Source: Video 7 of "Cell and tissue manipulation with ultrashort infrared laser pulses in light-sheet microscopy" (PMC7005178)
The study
The authors couple a femtosecond infrared laser to a multiview light-sheet microscope (MuVi-SPIM), so that chosen regions of living Drosophila and zebrafish embryos can be manipulated while the sample is imaged in 3D.

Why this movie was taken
It shows two-photon optogenetics with whole-embryo imaging around gastrulation. The Drosophila embryo carries membrane-anchored CIBN::pmGFP and mCherry-CRY2::dOCRL, a light-sensitive tool designed to bring the OCRL phosphatase domain to the plasma membrane and deplete PI(4,5)P2 there. A rectangle on the ventral side was scanned repeatedly with a 780 nm pulsed laser; the yellow box in the first frame appears to mark it. Once the onset of gastrulation was seen, whole-embryo imaging began, with sparser activation continuing. The signal is grey; the channel is not stated (probably mCherry). Labelled panels, top to bottom: ventral view, dorsal view, sagittal section. Anterior is probably left. The clock appears to read minutes and seconds, 00'00" to 17'20". Scale bar 100 µm.

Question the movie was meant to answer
How do cell shape and tissue shape change over time inside the light-targeted region compared with the rest of the embryo?

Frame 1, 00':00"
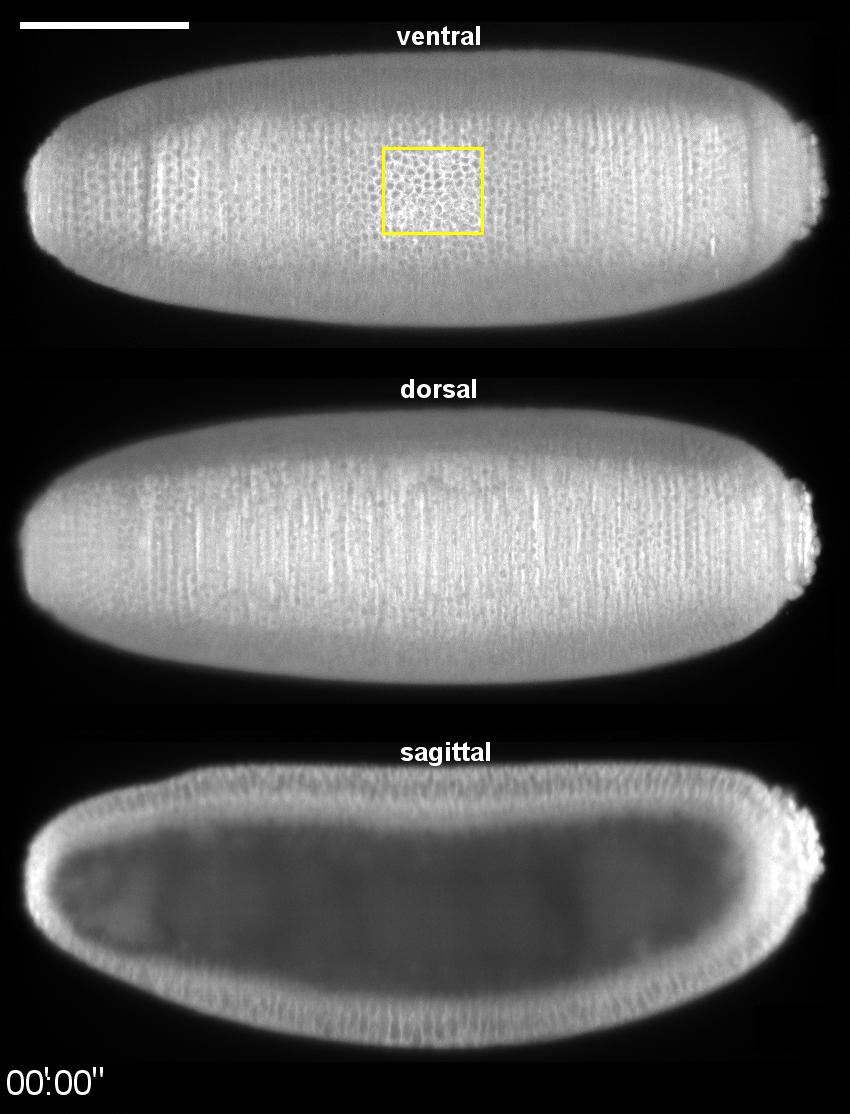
This is a Drosophila embryo at the end of cellularisation: a single sheet of tall columnar cells encloses the yolk in sagittal section, and the rounded pole cells, the future germline, sit at the posterior end, slightly toward the dorsal side. Normally, the ventral mesoderm precursors, specified by Twist and Snail, now contract apical actomyosin. Their apices shrink, the cells lengthen and then shorten, and the strip folds inward as the ventral furrow.

The experiment tests what happens when one patch of this strip cannot contract. Light makes CRY2 bind CIBN at the membrane, bringing in the OCRL phosphatase to remove PI(4,5)P2, a lipid that helps anchor and organise cortical actin. In earlier optogenetic work, this blocked apical constriction.

The boxed ventral cells, a patch roughly 60 by 50 µm, already have brighter, sharper outlines than their neighbours. If the signal is mCherry, this fits OCRL having moved from cytosol to membrane there, with little recruitment outside; it does not measure PI(4,5)P2 itself. No ventral furrow is evident inside or outside the box, and the ventral epithelium is still smooth in section, so any tissue-scale difference has yet to appear. The untreated ventral cells in front of and behind the patch serve as the internal control.

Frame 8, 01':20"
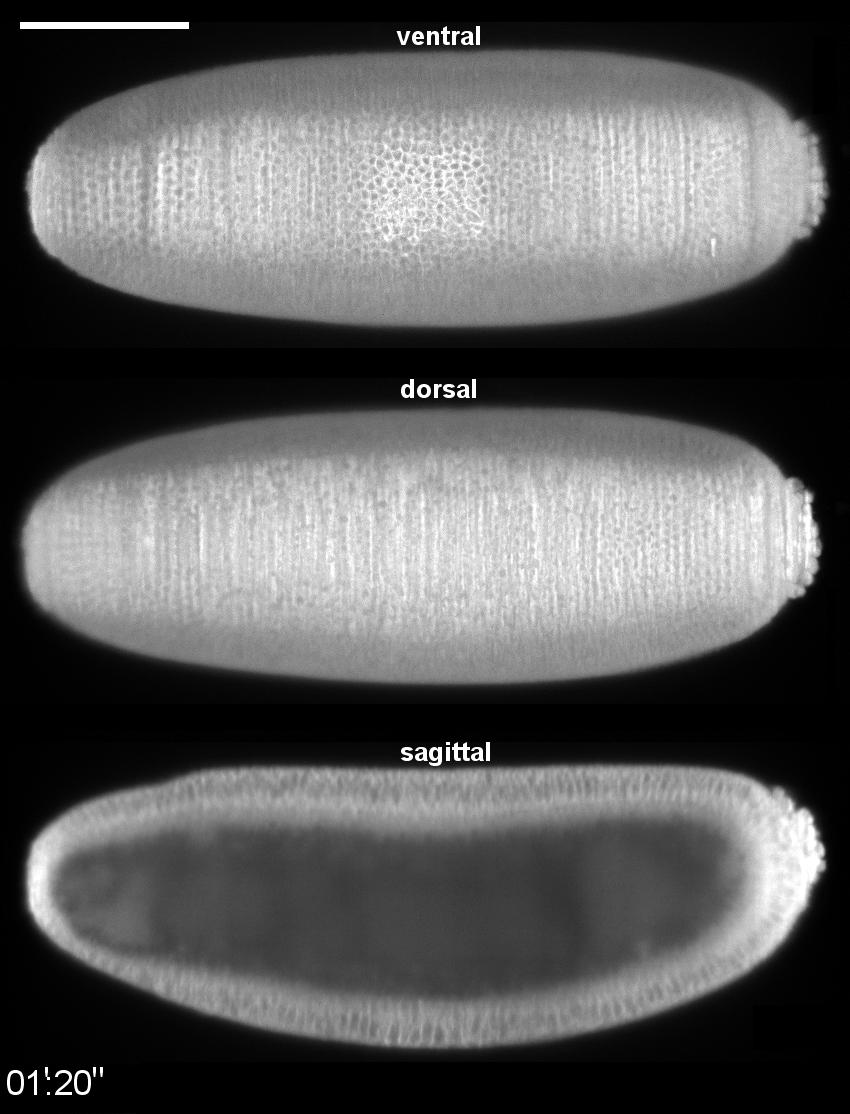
The treated cells keep the recruited phosphatase at their membranes. Their outlines remain the brightest and sharpest on the ventral side, as expected if the sparser light pulses renew CRY2–CIBN binding, which in other work decays with a half-time of about 9 minutes (PMC4683098). The brightness still ends close to the targeted patch, so recruitment has not spread visibly through the embryo.

Within the patch the cells are not uniform: most keep open, rounded-polygonal apices, while those toward one lateral edge have smaller, more irregular outlines. That difference was already present at 00'00", so it did not arise during these 80 seconds. It could be strain on a cortex weakened by earlier PI(4,5)P2 loss, but a small difference in the depth sampled across the curved surface would look similar.

The untreated ventral cells have not formed a furrow either, and the ventral epithelium stays smooth and tall in section. Mesoderm contraction normally begins unevenly, cell by cell, before tissue bends, so 80 seconds without folding does not yet show that the patch is blocked.

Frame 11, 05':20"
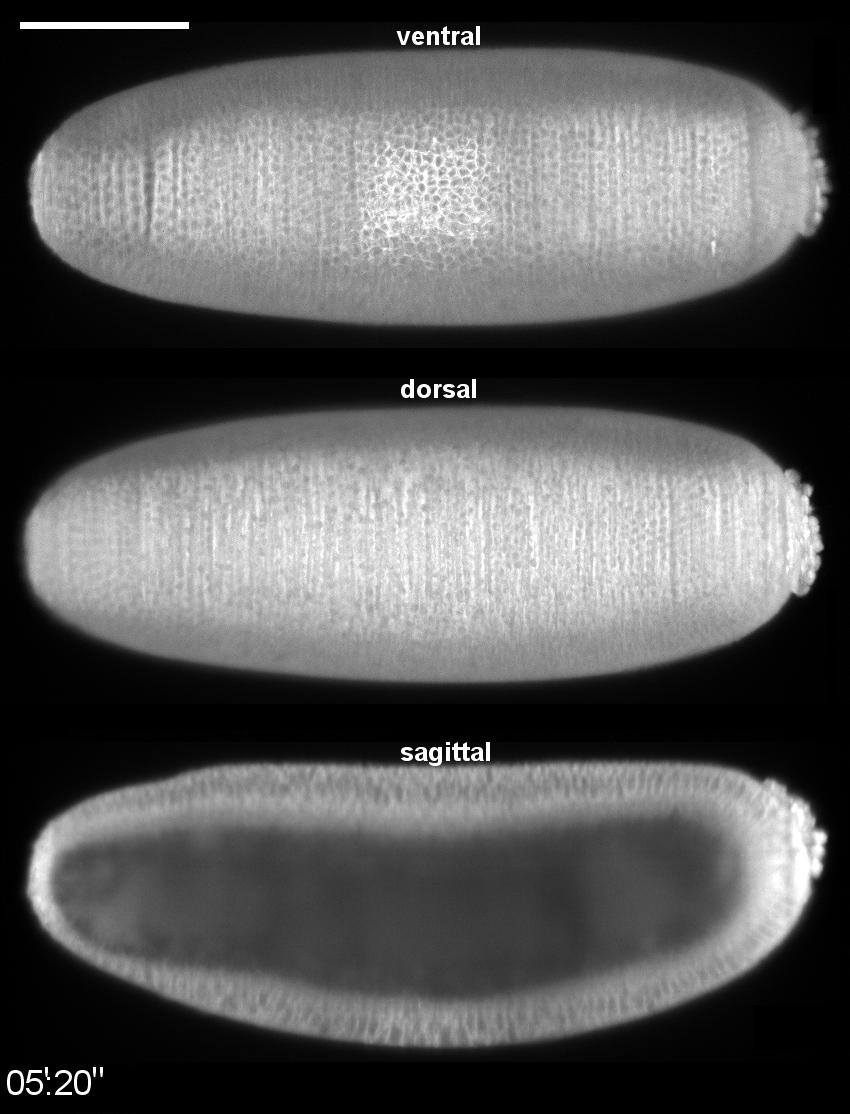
The posterior end begins to move before the ventral side shows any fold. The pole cells shift about 6 µm dorsally, the trailing ones as well as the leading ones, while the ventral outline of the posterior end stays in place. This is probably the start of posterior midgut movement, in which the epithelium under the pole cells normally carries them dorsally.

The phosphatase stays recruited in the targeted patch, whose bright region keeps its borders to within a cell or two. Its outlines stand out more, largely because the surrounding ventral tissue has dimmed a little, so the sparse pulses are at least keeping pace with CRY2–CIBN dissociation if the signal is mCherry.

Smaller, irregular outlines persist along the same lateral edge of the patch. Most other treated cells keep open apices, as expected if PI(4,5)P2 loss weakens their actin cortex. The first differences in shape are slight: the patch has lengthened along the body axis by perhaps 3 to 4 µm, and in section the treated cells are about 1 µm shorter while untreated cells behind them are 1 to 2 µm taller. These changes are close to the limit of what can be measured. No groove has formed in the untreated cells, so the block remains unproven.

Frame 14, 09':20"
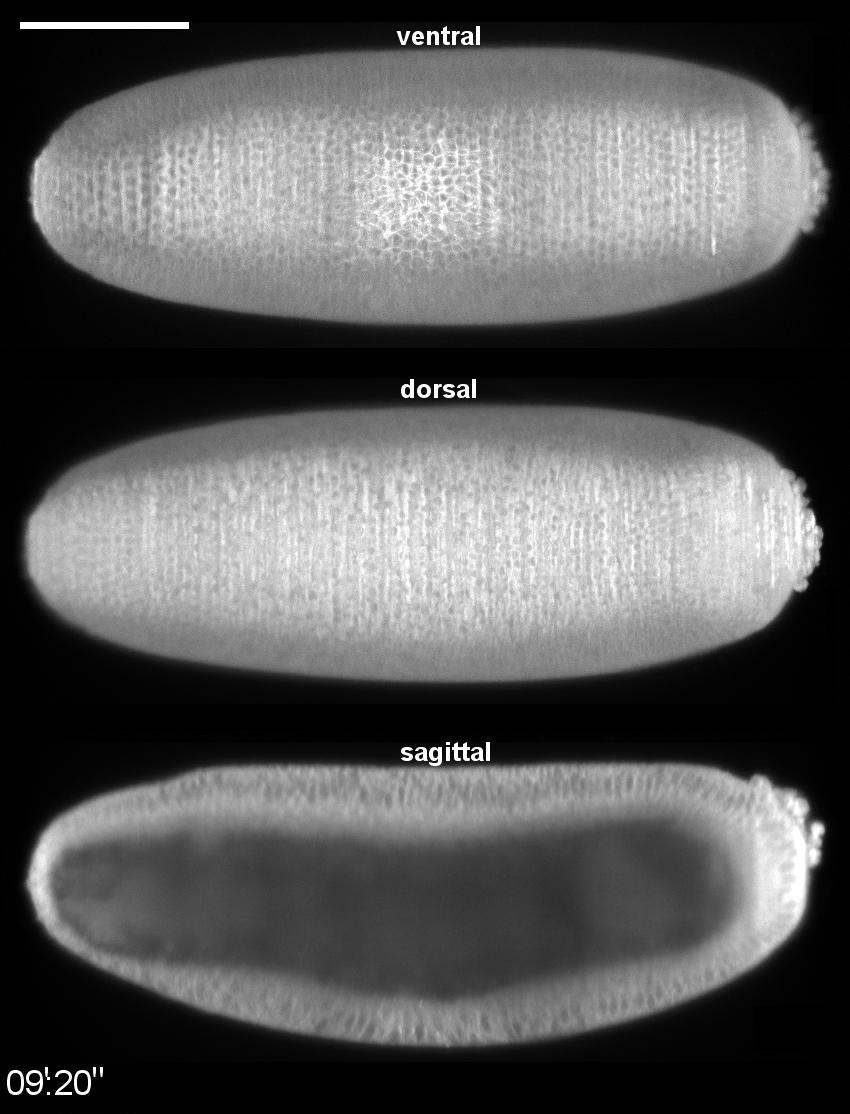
The ventral epithelium has started to change height unevenly. In section the treated cells are now about 27 to 28 µm tall, while untreated cells have lengthened to about 36 µm behind the patch and 33 µm in front of it, so a shallow basal dip lies under the patch. Normally mesoderm cells lengthen as their apices constrict, for some 10 to 12 minutes before they fold inward (PMC8896829). The untreated tissue is probably in that phase: its lateral rows have moved 2 to 3 µm toward the ventral midline, whereas the patch has hardly narrowed.

The treated cells still hold the phosphatase at their membranes and keep mostly open apices. The patch has lengthened along the body axis by roughly 10%, and some outlines look irregular or stretched, perhaps because a weakened cortex is yielding to contracting neighbours. Myosin and tension are not visible, so this is inferred from shape.

No furrow has formed in the untreated ventral cells, but their lengthening is recent, so this need not mean that they are blocked.

The posterior midgut movement continues. The leading pole cells advance about 7 µm, most of it in the first 80 seconds, and the surface beneath them flattens. In other work, apical myosin in this epithelium drives its flattening and inward movement (PMC4636290); it is not shown here.

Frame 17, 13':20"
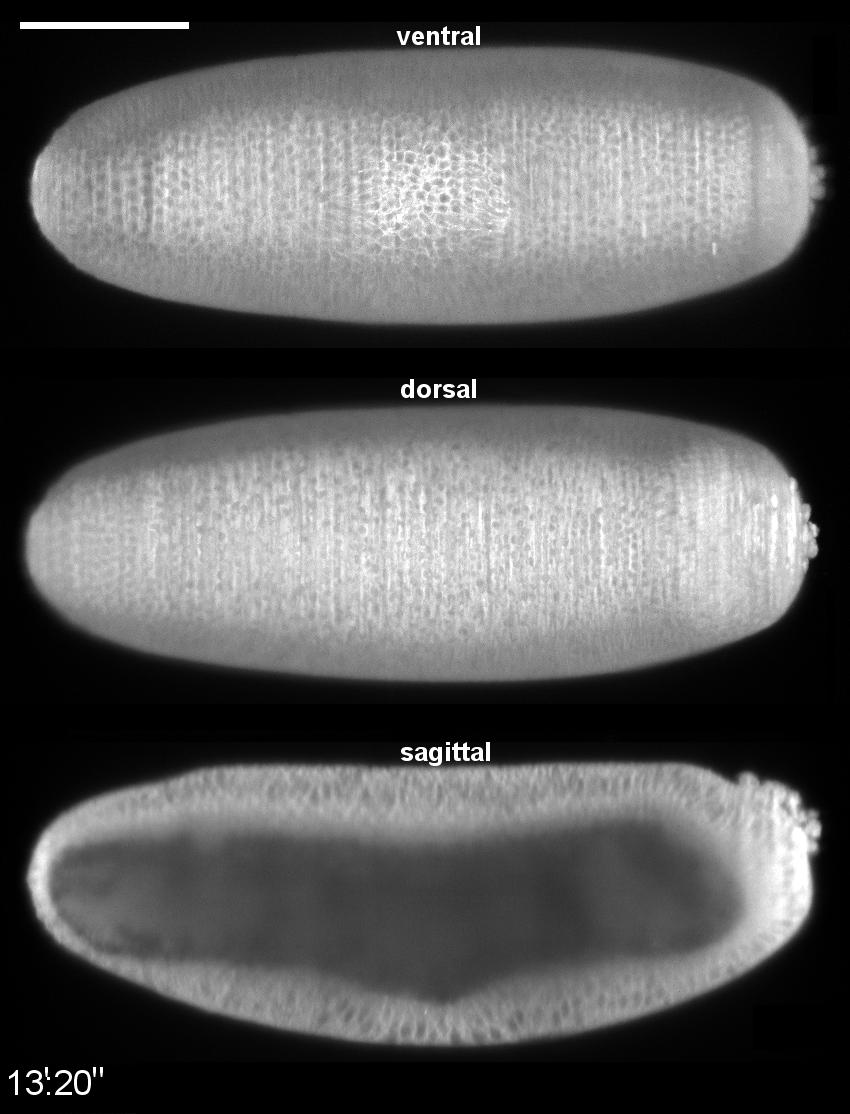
The targeted patch and the untreated ventral tissue are now clearly diverging in shape. In section, the treated cells have shortened to about 26 µm, while untreated cells have lengthened to about 39 µm behind and 34 to 35 µm in front, so the basal dip deepens to a V and yolk fills the notch. The thickening of the neighbours contributes more to this than the shortening of the patch.

At the surface the untreated tissue keeps closing on the ventral midline: its lateral rows are now 5 to 6 µm nearer each other across a strip about 40 µm wide, while the patch has narrowed by only 1 or 2 µm. The patch has instead lengthened by nearly a fifth along the body axis, many treated apices look larger, and outlines at its anterior and posterior margins and along one lateral edge are drawn out along that axis. Together this suggests that untreated mesoderm cells are constricting and pulling on soft treated cells. Basal relaxation in the patch could add to the notch, and single untreated apices are too indistinct to measure. The outer surface has no furrow.

The posterior midgut movement continues: leading pole cells advance dorsally by another 7 µm or so, and the surface just in front of them sinks into a shallow notch. Thus the patch does not halt morphogenesis at the distant posterior end.

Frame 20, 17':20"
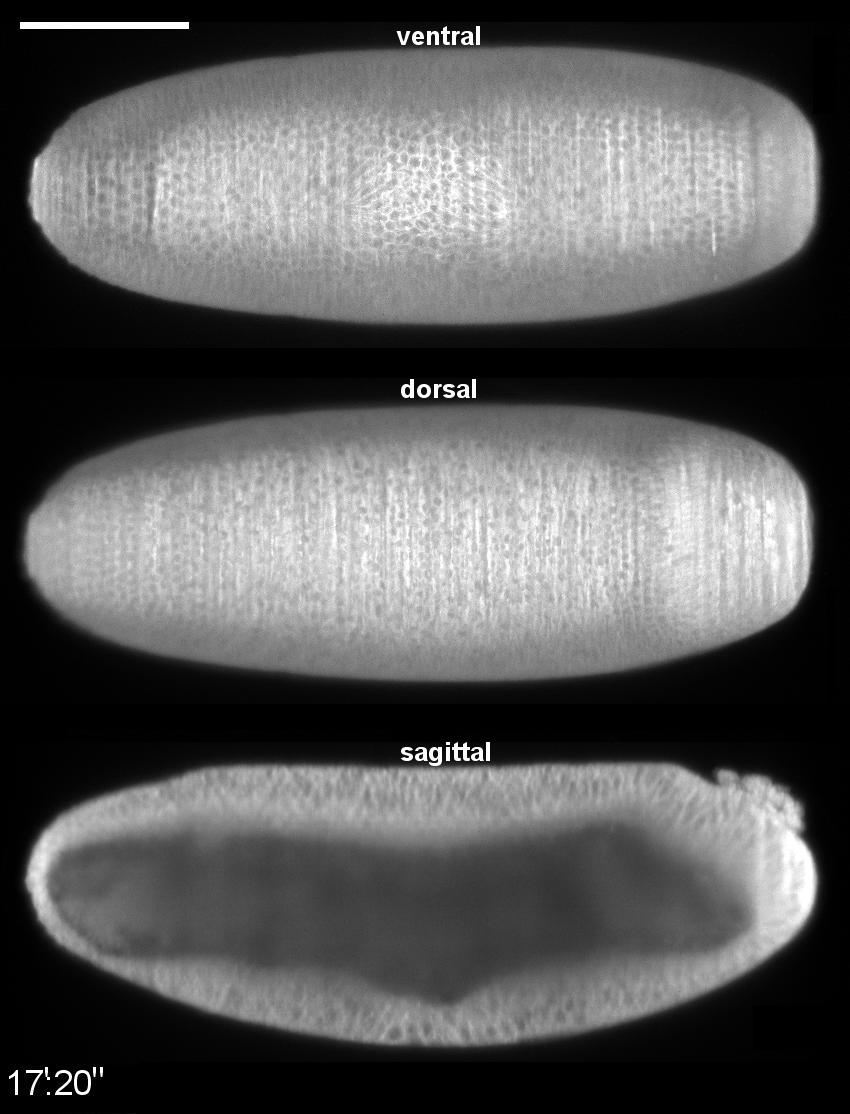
The posterior midgut region is turning dorsally faster than before. The leading pole cells advance roughly 12 µm at a nearly steady pace, almost double the distance of the previous four minutes, and the last ones leave the posterior tip. The cleft in front of them deepens, so the epithelium beneath is probably tilting and carrying them.

In section the treated ventral patch changes little: its cells stay near 26 µm tall and the untreated cells gain only about another 1 to 2 µm. The surface keeps moving. Untreated tissue has now closed on the ventral midline by about 8 µm, roughly twice as much as the patch, and has shortened along the body axis beside it. The patch has been drawn out by about a fifth along that axis, and the elongated outlines at its two ends fan toward the midline, one focus in front and one behind. This is what soft cells between two contracting regions would do, although neither force nor myosin is visible.

The movie ends with no clear ventral furrow, even outside the patch, and the ventral outline in section has stayed smooth. In earlier work with this tool, strongly treated mesoderm stretched along the body axis, its neighbours hyperconstricted, and invagination stopped globally (PMC4683098). This embryo fits that pattern. Stray activation strong enough to stop contraction elsewhere is now less likely, but a weaker effect or general delay remains possible.

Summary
In a normal embryo at this stage, ventral mesoderm cells contract their apical actomyosin and fold inward. Here, light recruits the OCRL phosphatase to the membrane in one ventral patch to remove PI(4,5)P2 and weaken the actin cortex. From 00'00" the patch had the brightest outlines on the ventral side, which fits local recruitment if the signal is mCherry. They stayed bright to the end. The ventral epithelium began as an even sheet about 31 µm tall and changed little until 05'20". By 09'20" a shallow basal dip had formed under the patch, and by 13'20" it was a V. By 17'20" treated cells were about 26 µm tall, and untreated cells about 40 µm behind the patch and 36 µm in front. Untreated tissue closed on the ventral midline, while the patch kept open apices and lengthened by about a fifth along the body axis. No clear ventral furrow was visible anywhere by 17'20". Meanwhile the leading pole cells moved roughly 30 µm dorsally, starting before 05'20" and fastest after 13'20", and a cleft deepened in front of them. Posterior morphogenesis therefore continued.

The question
The movie answers this for tissue shape, and partly for cell shape. Inside the patch, many cells keep open, rounded apices, become shorter, and lie over a basal notch (09'20" to 17'20"), and those at the anterior and posterior margins stretch along the body axis. Outside it, the ventral epithelium lengthens, moves toward the midline about twice as much as the patch does, and shortens along the body axis beside it, and the posterior end turns dorsally. This fits passive tissue pulled by contracting neighbours. Earlier work with this tool saw the same stretching, hyperconstricted neighbours and a global arrest of furrowing (PMC4683098). Single untreated apices are too indistinct to measure, so their constriction is inferred from tissue movement. Without an unactivated embryo, arrest by the patch cannot be told from a weak stray effect or delay; the legend of the single-plane recording of this experiment reports furrowing outside the activated region by its end. The movie shows neither PI(4,5)P2 nor myosin.

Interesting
First, the basal V owes more to untreated neighbours lengthening (about 9 µm behind and 5 µm in front) than to treated cells shortening (about 5 to 6 µm). That would mean cell height responds to mechanical contrast at the boundary. I am fairly sure of the shape, less of its cause. Segmenting whole cells for height and volume, and imaging basal myosin, would test it.

Second, elongated outlines fan toward one midline focus at each end of the patch, and tissue moves toward both foci. This suggests tension along the body axis that the patch does not resist. I am fairly sure of the movement. The posterior midgut may add some pull, since endoderm invagination stretches the germband in other work (PMC4636290), but the tissue between it and the patch shortens, which points to local contraction. Laser cuts at the margins, comparing recoil along and across the axis, would test it.

Third, no cephalic furrow is evident by 17'20", although it normally begins as paired lateral folds early in gastrulation (PMC12527948). The unrolled view of the same experiment, which includes the sides, shows none by 16'00" either, whereas the study's cauterised embryo has one before its ventral side folds. This could mean a general delay or low-level activation elsewhere, which would weaken the reading that the patch alone stopped the furrow. My confidence is moderate that the fold is absent and low about why. Age-matched embryos, unactivated or scanned without CRY2, would test it.

